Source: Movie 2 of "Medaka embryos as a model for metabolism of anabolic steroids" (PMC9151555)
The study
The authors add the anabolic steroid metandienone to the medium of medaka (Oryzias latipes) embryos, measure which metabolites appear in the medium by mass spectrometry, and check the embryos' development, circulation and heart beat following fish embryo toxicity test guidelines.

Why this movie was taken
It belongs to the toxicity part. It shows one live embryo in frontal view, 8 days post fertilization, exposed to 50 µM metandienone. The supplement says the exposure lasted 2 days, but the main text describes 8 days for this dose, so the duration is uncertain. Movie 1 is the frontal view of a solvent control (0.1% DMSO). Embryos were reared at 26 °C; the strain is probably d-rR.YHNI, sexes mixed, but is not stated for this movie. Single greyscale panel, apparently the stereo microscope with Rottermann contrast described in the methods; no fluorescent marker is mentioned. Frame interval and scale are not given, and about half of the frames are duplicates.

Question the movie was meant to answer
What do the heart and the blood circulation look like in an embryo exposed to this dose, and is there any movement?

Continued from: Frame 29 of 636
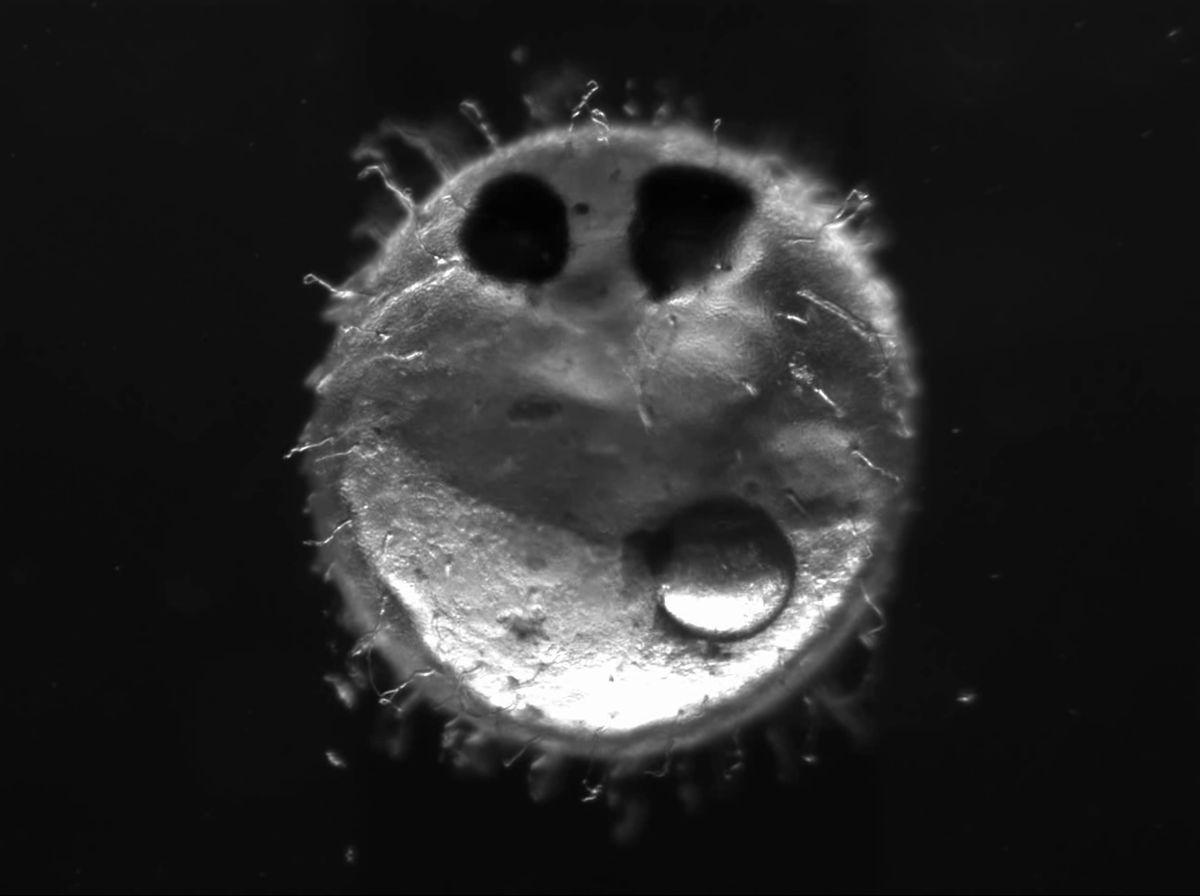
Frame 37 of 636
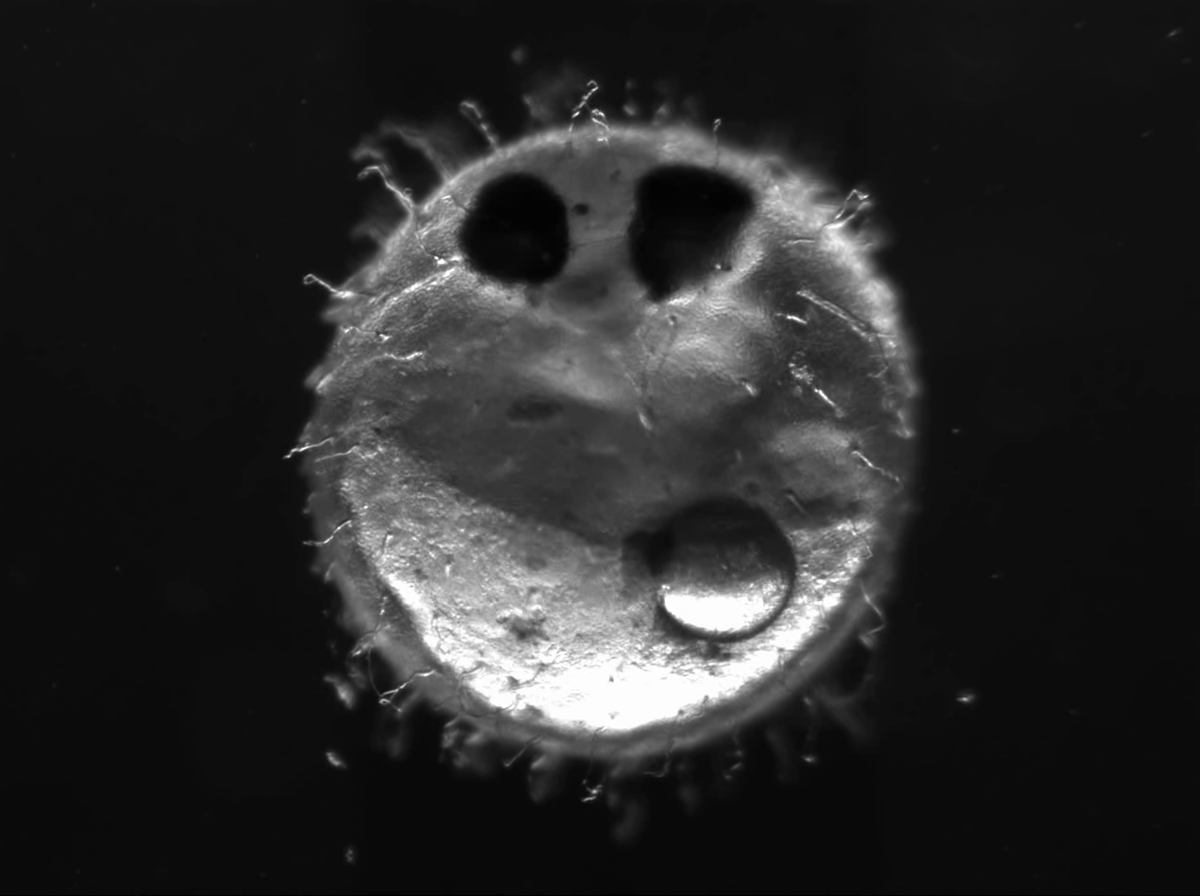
The heart relaxes after its second contraction. The tip of the strand leaves its raised position at about frame 33 and is back at its lower, resting place by frame 35, while the eyes, dark patch, oil droplet and yolk pigment stay fixed. The yolk is not tugged, so the force of the beat stays within the strand.

The fine, forked line just below the head combines two things. Its lower stem, with the bright tip, is the part that moves with each beat, so it belongs to the heart or its attachment rather than to the chorion. The outer arm does not move and may be a chorionic villus lying in front of the embryo. A narrow, beating stem without a rounded atrium and ventricle fits a tube-like heart. The yolk surface shows only small, directionless variation in grain, so no circulation is seen. Two beats at similar spacing show a rhythm, but its real rate cannot be given without the frame interval.

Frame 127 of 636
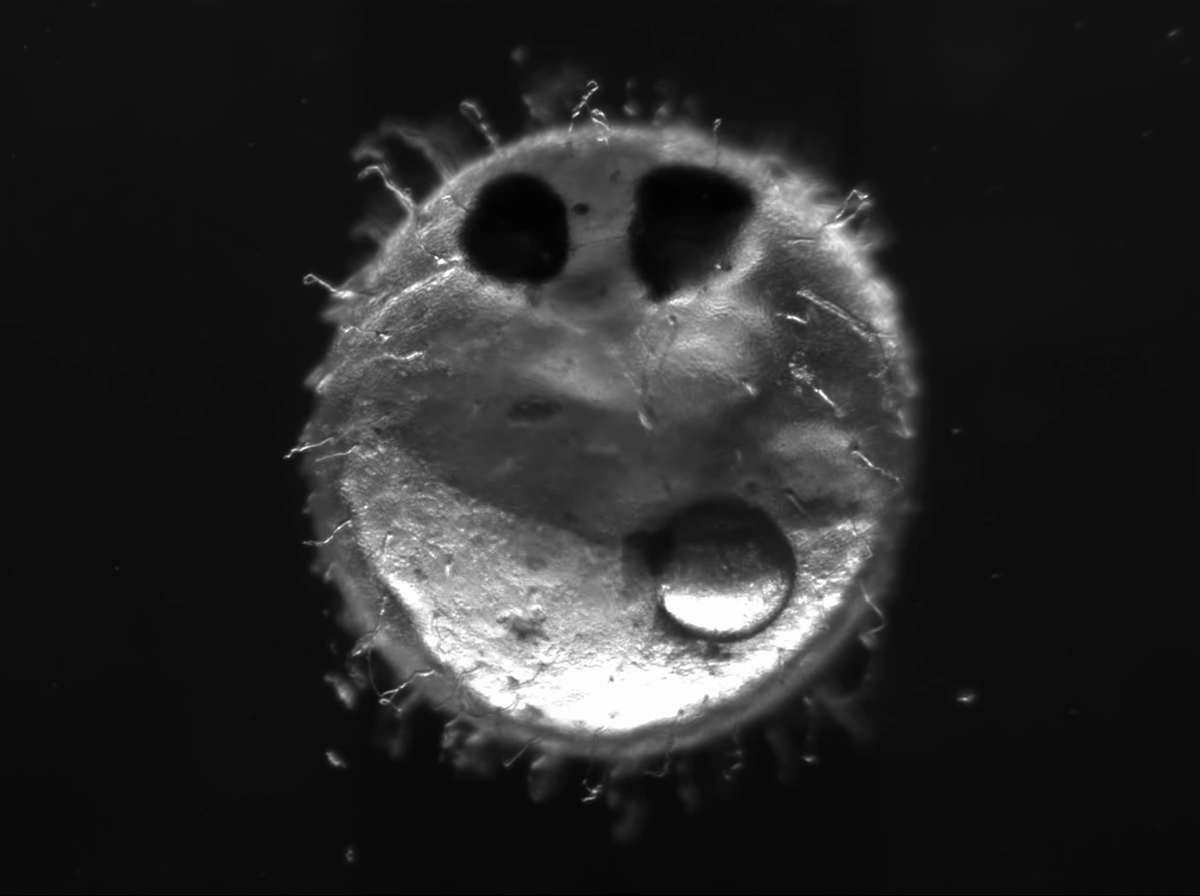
The heart beats steadily. The strand under the head contracts four more times, around frames 49, 71, 91 and 111, and is now relaxed just before the next beat. Each time its bright tip is pulled toward the head and slips back, while the eyes, the dark patch and the oil droplet stay fixed. This regular spacing of about twenty frames shows a working pacemaker, and the single narrow strand fits a tube-like heart without distinct chambers.

The pale tissue beside the strand, under the embryo's left eye, brightens and dims too, but less regularly and not at a fixed point of the heartbeat. It is therefore probably a second moving part, such as a pectoral fin or gill cover, rather than a heart chamber. The heart rate cannot be given in real time. If the control was filmed at the same frame interval, however, this heart is slower, because the control beats about every sixteen frames. No blood cells can be followed across the yolk, where the control shows vessels carrying blood.

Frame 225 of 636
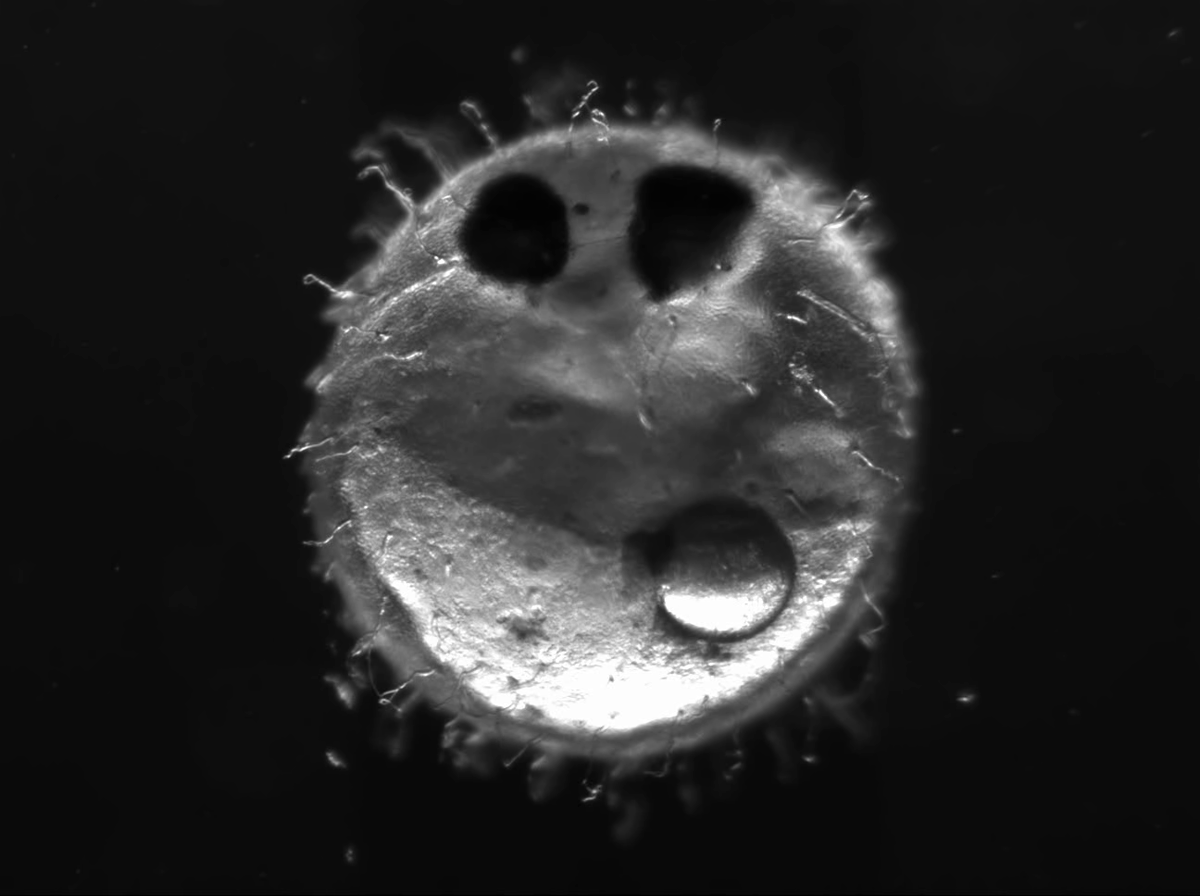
The heart keeps the same rhythm. The strand contracts five more times, around frames 133, 151, 171, 191 and 211, and at the present moment it is relaxed again, with its tip at the lower position. The spacing remains about twenty frames, and the pull is as large as in the first beats, so pacemaker and muscle show no fatigue. The eyes, dark patch and oil droplet stay fixed, so a body twitch is not the cause.

The pale tissue under the embryo's left eye dims near the same pace but drifts out of step with the heart, first shortly before a contraction and later between contractions. A chamber coupled to the tube should keep step, so a fin or gill cover is the better guess, although an uncoupled atrium is conceivable.

The yolk and pigment spots look the same, with no new swelling or pooled blood. No blood cells can be followed across the yolk, so this regular heart is not seen to produce circulation.

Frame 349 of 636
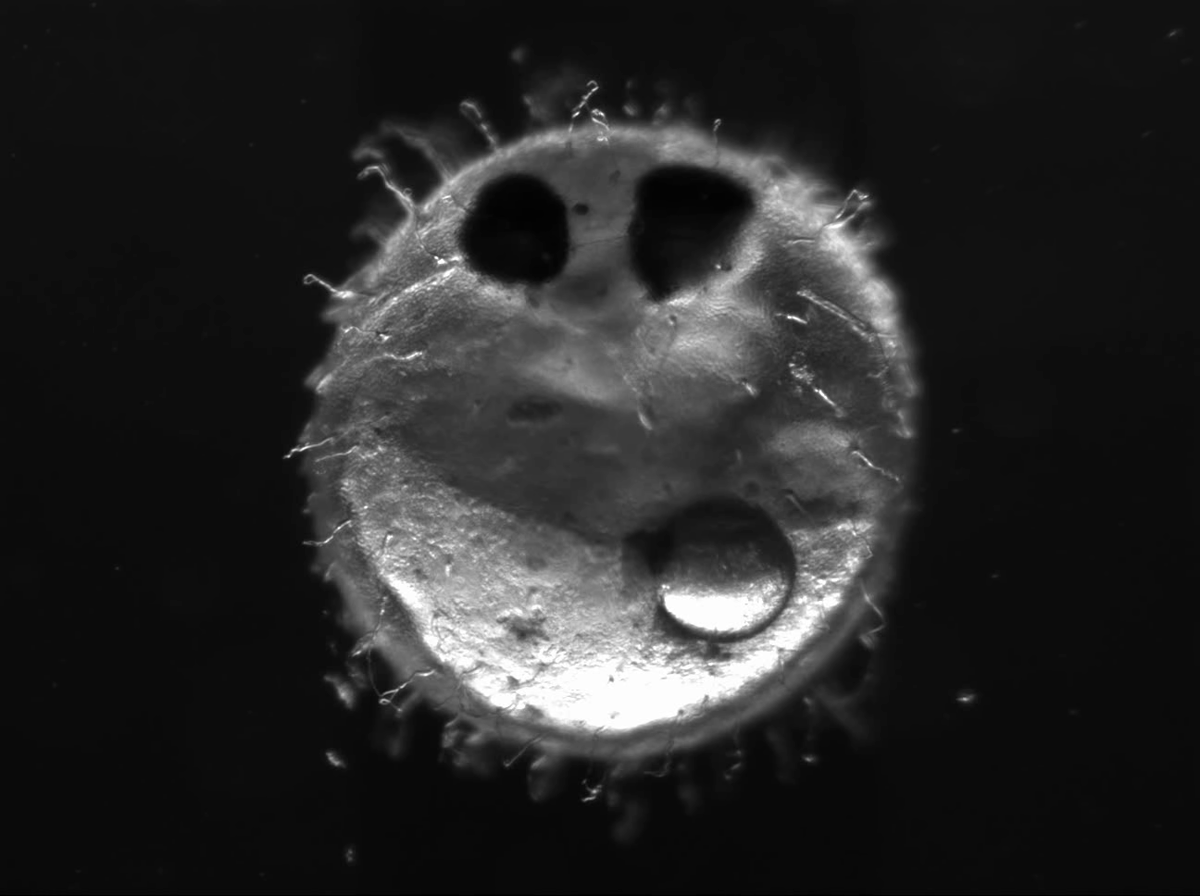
The heart still beats regularly. The strand contracts six more times, around frames 231, 251, 271, 291, 313 and 333, and is just starting its next contraction now, as its tip leaves the resting position. The intervals stay at 20–22 frames, so conduction along the tube and pacemaking persist under 50 µM metandienone. The duller pale tissue at this moment belongs to another phase of movement and does not signal a weaker heart.

That pale tissue, under the embryo's left eye, moves at irregular intervals and has drifted through most of a cycle relative to the heart. This independence fits a pectoral fin or gill cover working under its own nervous control, so the embryo is probably not motionless even though its body and eyes hold their posture.

The dim zone has not widened, no blood has pooled, and the yolk and pigment spots keep their form. This argues against rapidly developing oedema or haemorrhage during the recording, but not against oedema formed earlier. No blood cells can be followed along a vessel.

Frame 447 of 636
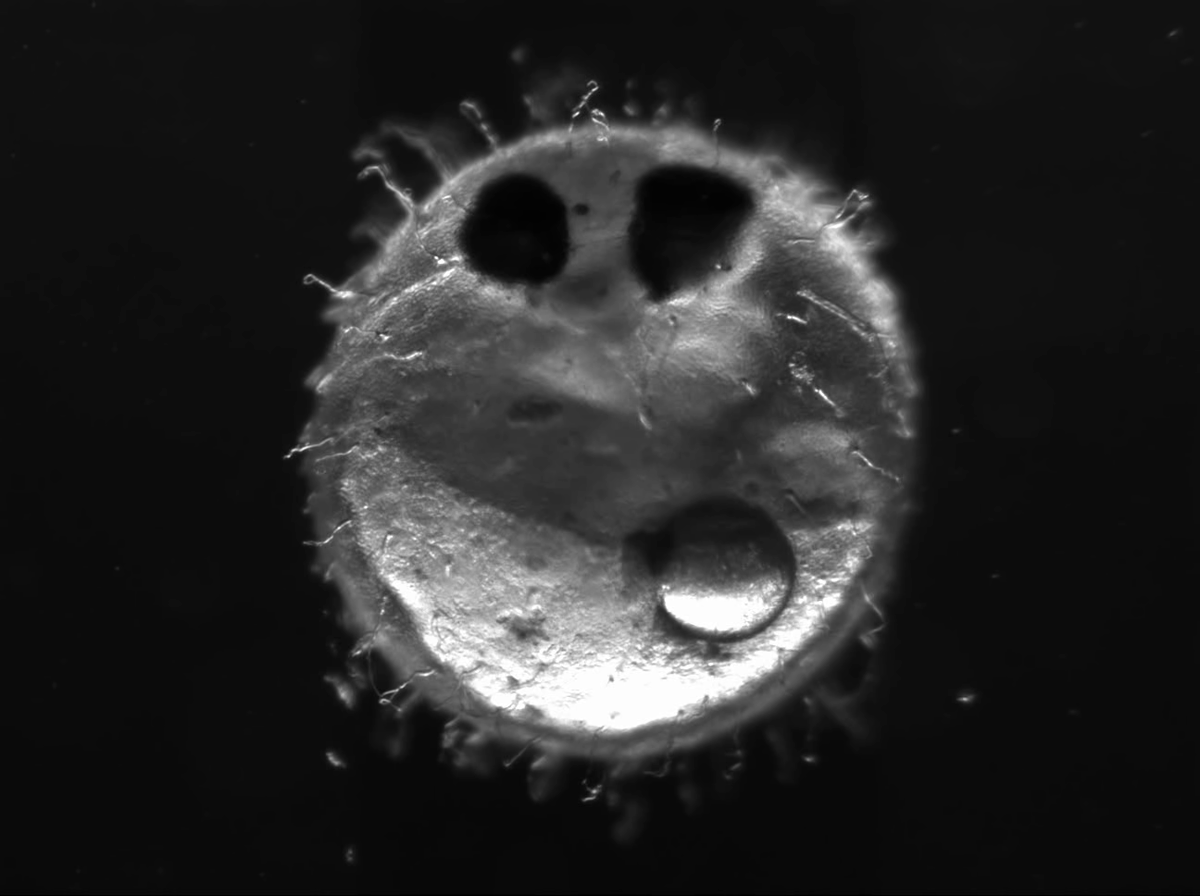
The heart continues at an unchanged pace. The strand contracts five more times, around frames 353, 373, 393, 415 and 437, and has just relaxed again. Its tip travels the same short distance as before, while the eyes, dark patch and oil droplet stay fixed, so neither the rhythm nor the visible shortening is fading.

The strand moves as one narrow piece, and no chamber is seen to swell as another empties. In the control, broad chambers change shape strongly with each beat, so this heart probably moves little blood even though it beats reliably. A medaka mutant whose heart stays a linear tube likewise keeps beating without blood circulation (PMC6603046), which shows that the two can come apart.

The pale tissue under the left eye continues its irregular movement, sometimes with several quick dips close together. The dim zone has not widened, no blood has pooled, and the pigment spots keep their form. No blood cells can be followed along a vessel, so contraction is established but circulation is not.

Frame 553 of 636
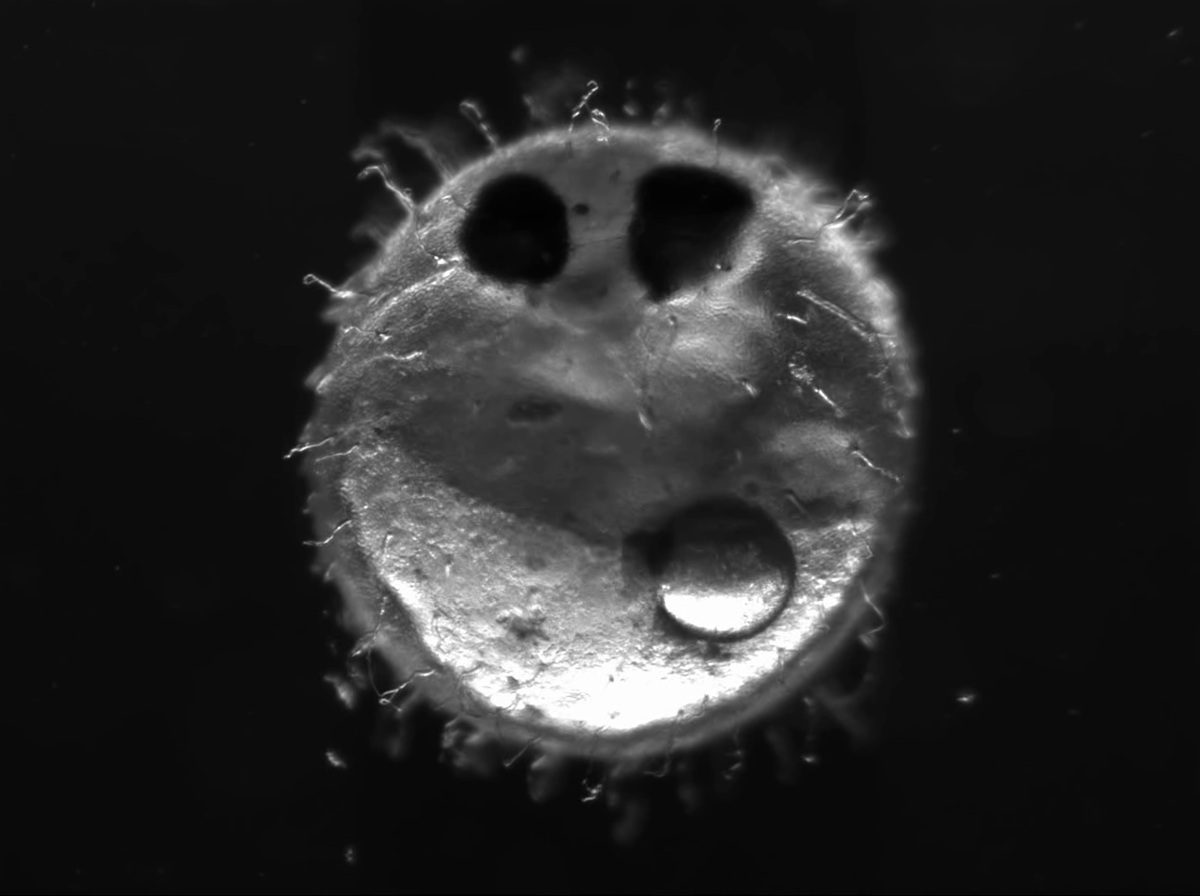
The heart keeps beating late in the recording. The strand contracts five more times, around frames 457, 477, 499, 519 and 539, and is about to start the next beat. The spacing and the short pull of the tip toward the head match those of the first beats, so the pacemaker has not slowed and the muscle still shortens to the same visible extent.

The yolk surface around the ragged pigment spot changes slowly from about frame 480, as neighbouring patches darken and brighten without travelling along a vessel. A slight shift in the relief of the yolk surface, perhaps from tissue moving beneath it, explains this better than blood, which would move in a direction.

The embryo's posture and eye position match the earlier moment, while the pale tissue under the left eye still moves irregularly, probably as a fin or gill cover. The dim zone is unchanged, and no blood has pooled. No blood cells can be followed in a vessel, so circulation under metandienone remains unproven.

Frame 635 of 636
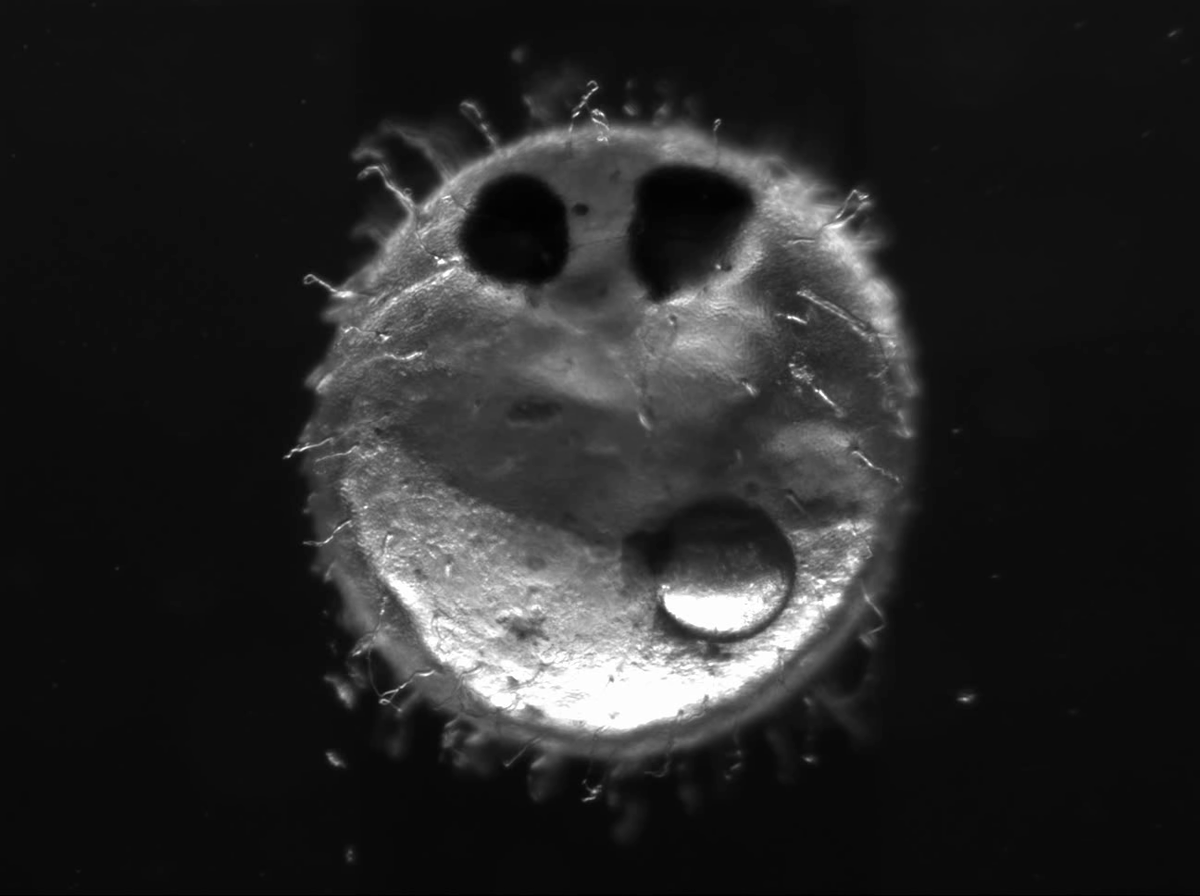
The heart beats to the end of the recording. The strand contracts four more times, around frames 559, 579, 601 and 621, and lies relaxed in the last frame. Its rhythm of about twenty frames is as regular as at the start, and its tip is still pulled by the same small distance, so the pacemaker and muscle work steadily at 50 µM metandienone. Such a short pull cannot show how much blood, if any, is ejected.

The narrow, single strand, without a looped atrium and ventricle, fits the authors' description of a tube-like heart. The pale tissue under the left eye goes on moving out of step with it, and is probably a fin or gill cover. The body and eyes hold the same posture.

No blood cells can be followed across the yolk, although the control shows streaming vessels. The slow change in the yolk surface around the pigment spot has persisted, without any direction of flow. The dim zone has not widened and no blood has pooled, so nothing suggests acute oedema or haemorrhage during filming. The movie fits a living embryo with a regular but malformed heart and no visible circulation.

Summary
A late medaka embryo lives off its yolk and oil droplet. In a normal embryo the heart receives venous blood from the yolk surface and pumps it through two chambers to the gill arches and body. Throughout frames 1–635 (no real times are available), this embryo held its posture, with fixed eyes, oil droplet and yolk edge. Its heart beats from the first frames to the last: a narrow strand under the head, near the midline, contracts about 31 times, every 20.4 ± 1.0 frames, and each contraction pulls its lower tip a short way toward the head, by about half a percent of the egg's diameter. The middle of the strand tends to move about two frames before its tip. Rhythm and excursion do not change during filming. The pale tissue under the embryo's left eye also moves at about the same average pace, but out of step with the strand, so it is probably a pectoral fin or gill cover. No blood cells advance on the yolk. No new oedema or haemorrhage developed during filming.

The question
The heartbeat is shown, and it is regular (frames 1–635). The heart has the form of a narrow strand, without the broad chambers that change shape strongly in the control, which agrees with the authors' legend of a tube-like heart resembling a 4-day stage. Circulation is not seen: in the frontal control, blood streaming makes about a fifth of the egg's area vary over time, along trunk and yolk vessels, whereas here only about 4% varies, chiefly the strand, the pale tissue and small surface changes. The trunk does not face the camera in this view, so slow or hidden flow remains possible. The control heart beats every 16.2–16.4 frames, so if both movies share a frame interval, this heart beats about 20% more slowly; that interval is not given. One treated embryo cannot prove that metandienone caused the difference, and the exposure time is uncertain. The broad, dim zone below the head, absent in the control, is probably an enlarged pericardial space, but shading is not excluded.

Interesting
First, a regular beat goes with no visible circulation. A linear heart tube can beat without moving blood, as in a medaka mutant with normal heart rate at 2–3 days (PMC6603046), and in mercury-poisoned medaka severe pericardial oedema comes with a tube heart (PMC5012308). Metandienone might block looping or stretch a formed heart through oedema; this movie cannot tell which. Confidence in the beat is high, in absent flow moderate. Filming from day 3 with labelled heart muscle and blood cells, at several doses, would separate these.

Second, the pale tissue has its own rhythm. In the lateral movie, an embryo with a stretched, tube-like heart beats every 20–21 frames, while a part behind its ear, probably a pectoral fin, moves irregularly and out of step with the heart. Its legend names it the control embryo, but its heart resembles this one, so the legend may be mistaken. A fin or gill cover is therefore my best guess for the pale tissue; an uncoupled atrium is less likely. Confidence is low. A timed view from both sides would decide.

Third, the yolk surface around a pigment cell changes slowly from about frame 480 and stays changed to the end. Patches darken and brighten side by side without direction, so a shift in surface relief is likelier than blood. Confidence is low; imaging at several focal depths would test it.

